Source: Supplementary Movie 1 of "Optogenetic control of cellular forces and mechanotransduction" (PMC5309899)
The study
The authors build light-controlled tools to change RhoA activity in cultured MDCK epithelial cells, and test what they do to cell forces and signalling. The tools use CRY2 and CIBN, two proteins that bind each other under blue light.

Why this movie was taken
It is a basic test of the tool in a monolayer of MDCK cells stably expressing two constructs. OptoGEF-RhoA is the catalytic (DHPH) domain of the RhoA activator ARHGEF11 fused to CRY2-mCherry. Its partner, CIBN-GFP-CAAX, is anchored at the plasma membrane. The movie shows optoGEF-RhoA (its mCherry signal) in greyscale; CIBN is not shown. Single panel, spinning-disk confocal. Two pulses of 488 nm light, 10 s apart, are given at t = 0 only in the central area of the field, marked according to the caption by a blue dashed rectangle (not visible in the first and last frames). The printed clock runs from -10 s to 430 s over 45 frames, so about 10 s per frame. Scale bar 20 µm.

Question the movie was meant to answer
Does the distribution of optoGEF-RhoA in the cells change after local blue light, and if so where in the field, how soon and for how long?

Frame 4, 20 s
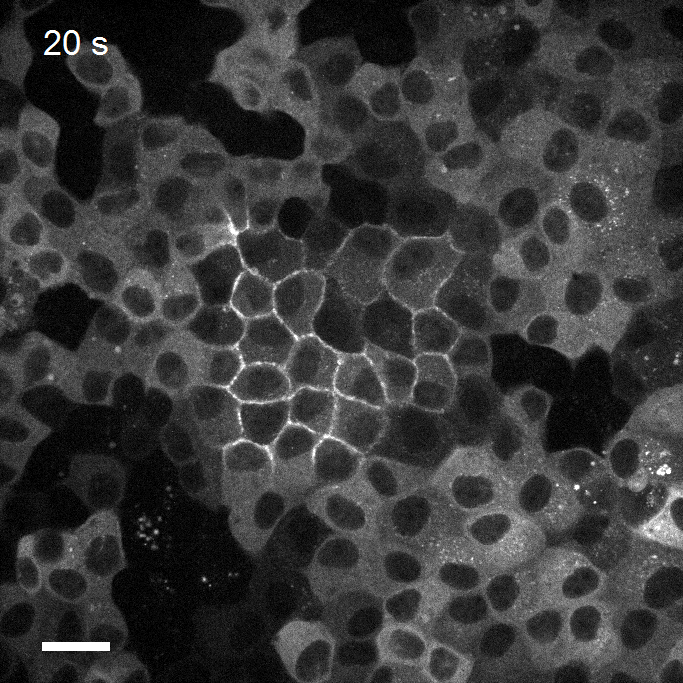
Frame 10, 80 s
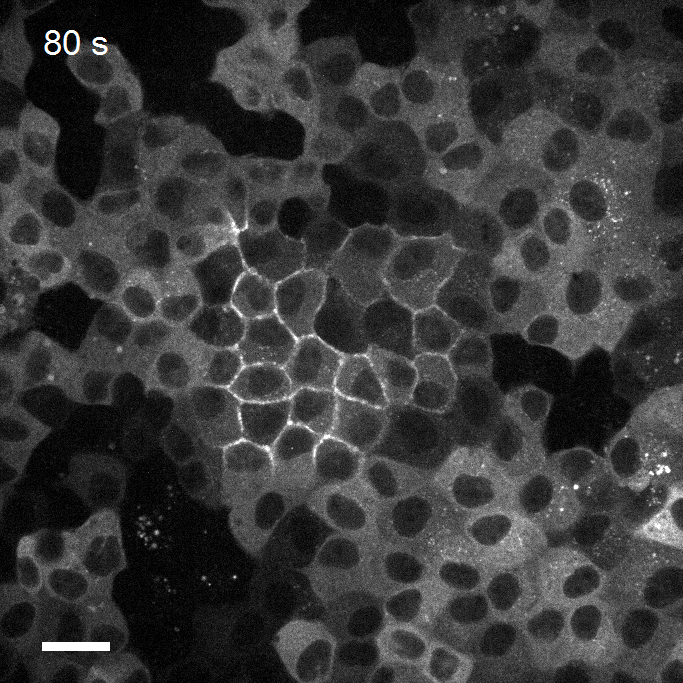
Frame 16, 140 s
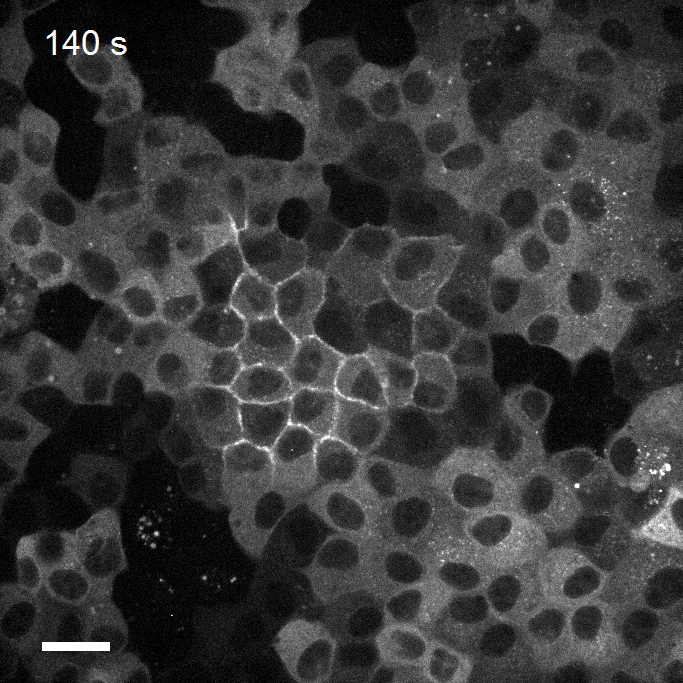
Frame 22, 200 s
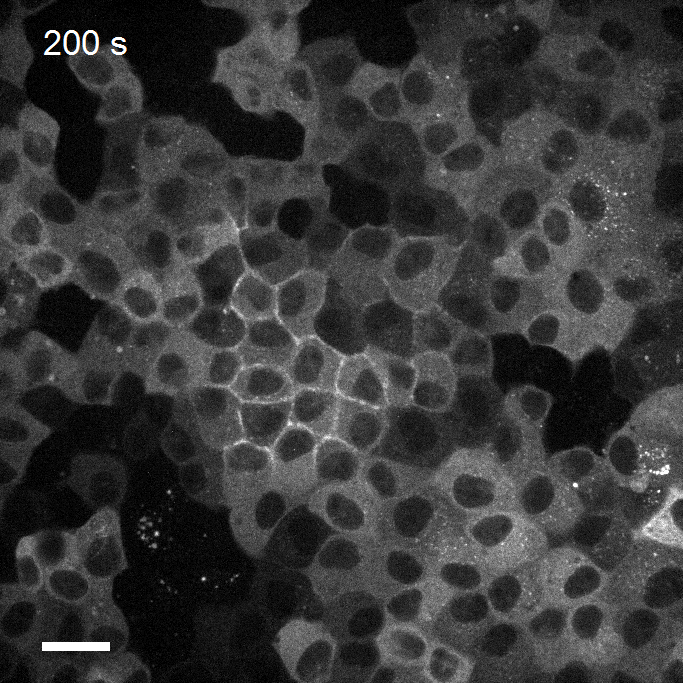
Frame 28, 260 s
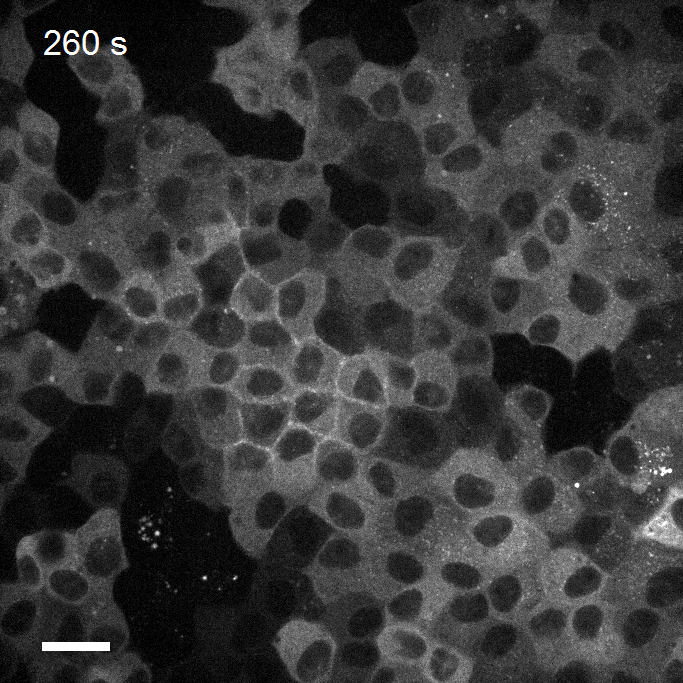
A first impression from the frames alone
Membrane release has a shoulder and a slow tail rather than one exponential decay. The note estimates of remaining contact contrast are near full to about 50 s, about 90% at 80 s, 75% at 140 s, 50% at 200 s, 25% at 320 s, and roughly a sixth at both 380 and 430 s. The fractional loss per second thus roughly doubles after 140 s and then stalls. Independent single-step CRY2 reversion predicts a constant fractional loss, so the earlier explanation is incomplete. Inference: active CRY2 in excess of free CIBN could refill vacated sites at first, multivalent CRY2 clusters might release only after several members revert, or active RhoA could retain the PH domain. The tail could be a longer-lived bound fraction or a nonzero baseline.

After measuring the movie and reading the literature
Light-recruited RhoA activator lingers, then leaves the membrane
After a brief blue flash the RhoA activator stays on cell borders almost undiminished for a while before leaving at a steady rate; the paper's own averaged graph already shows this pause, and no separate slow-leaving fraction is needed.

When part of an MDCK monolayer is flashed with blue light, the cytosolic RhoA activator jumps to cell borders. If each molecule then reverted independently and fell off, a constant fraction would be lost per second from the start.

That is not what happens. In 27 of 27 measurable contacts of this field, release starts slowly and speeds up. Mean contact contrast is full to about 60 s on the printed clock, 92% at 80 s, 73% at 140 s, 50% at 200 s and 20% at 320 s. Fractional loss then holds near 8 per thousand per second. A single exponential fits badly, and the refilling cytosol independently rejects it. Contact pixels far from display white behave the same.

The claimed stall does not stand as a second process. About 10% of the signal remains late, more than in any of 120 shifted masks on unlit cells, but a saturable release with no baseline already predicts it, and the paper's 20 min curve returns to baseline.

The printed clock is doubtful. Figure 1c shows this field, and its panels, matched by eye, imply about 18 s per frame in both halves rather than 10. The shape survives, but rates in clock seconds are probably too fast. Movie 3, whose clock steps to 30 s after the pulses, also holds for about 60 s after light and falls to half in about 150 s, in one cluster. Movie 2 shows a plateau in recruited contrast, but one of its three regions is fitted equally well by an exponential.

The cause is untested: there is no dose series, no CIBN channel and no clustering mutant. I lean, at 40%, to active CRY2 in excess of its anchor. It gives the best joint fit to contacts and cytosol, and brighter cells hold their contacts relatively longer (rho 0.51, p 0.02, 20 cells). Yet that relation is not significant across segments (rho 0.29, p 0.14), depletion, position and peak predict nothing, and a partly lit edge cell had one of the longest shoulders. Release from CRY2 oligomers, which are known, remains nearly as likely. Retention by active RhoA alone is unlikely because mitochondrial recruitment also has an early plateau.

The source paper already plots the shoulder. Figure 1f is flat from about 2 to nearly 5 min in the mean of eight fields, though the text says only that dissociation takes about 5 min. A later study of this tool fits traction with sigmoidal relaxation. What remains is a per-contact confirmation and a warning about the clock.

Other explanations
Multi-step or multivalent release from CRY2 oligomers: about 35%. For: step models fit nearly as well; CRY2 oligomerises, and large clusters of some mutants outlast small ones (PMC5601944). Against: contacts prefer three steps and cytosol two, joint fit slightly worse; clusters are not seen as the bound pool. 
Multi-step dark reversion of CRY2 itself: about 15%; same curves, not separable here. 
Retention by active RhoA through the PH domain, as sole cause: under 5%; mitochondrial recruitment also has an early plateau (Fig. 1g), where RhoA is not expected. 
Artefact (display saturation, drift, bleaching, uneven frame timing): about 5%. First three tested. Timing: two figure panels and unlit motion argue against a change, but raw time stamps are missing and Movie 3 did switch from 10 to 30 s, so a hidden switch is not fully excluded. 
Separate long-lived bound fraction for the tail: under 10%; Fig. 1f returns to 1.00 by 20 min and the saturable model needs none.

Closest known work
Nearest: PMC5309899 (source, opened), Fig. 1f,g, the same plateau and fall averaged over fields; left as new is only the 27/27 per-contact count, the parallel cytosol curve and the model comparison. PMC9989885 (opened by passages): CRY2/CIBN ARHGEF11 in NIH 3T3, short pulse; traction fitted best by a double-sigmoid activation with its own relaxation delay; same kind of shape but in force, not bound GEF. PMC5601944 (opened by passages): CRY2 oligomers, similar dissociation half-times across mutants, small aggregates gone in 10 min, large ones persisting at least 1 h; bears on the rival. PMC12661439 (abstract opening only): concentration-dependent AtCRY2 tetramers. PMC9062429 (opened, no match for dissociation terms). The kinetic references cited by the source (24, 30) were not found or opened, so prior saturation modelling is not excluded.

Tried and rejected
Rejected as descriptions: single exponential, exponential with baseline, biexponential, sharp delay. Rejected as causes: contact-pixel saturation, drift, bleaching. Null predictors of shoulder length: per-cell fractional depletion; segment brightness, peak, edge distance, first-pulse fraction. My earlier statement that the residual lies within sham drift was too strong: 0 of 120 shifts reach it; what fails is the need for a second slow component. Failed measurement: first Movie 3 mask, replaced in a check. Figure 1c was matched to frames by eye only.

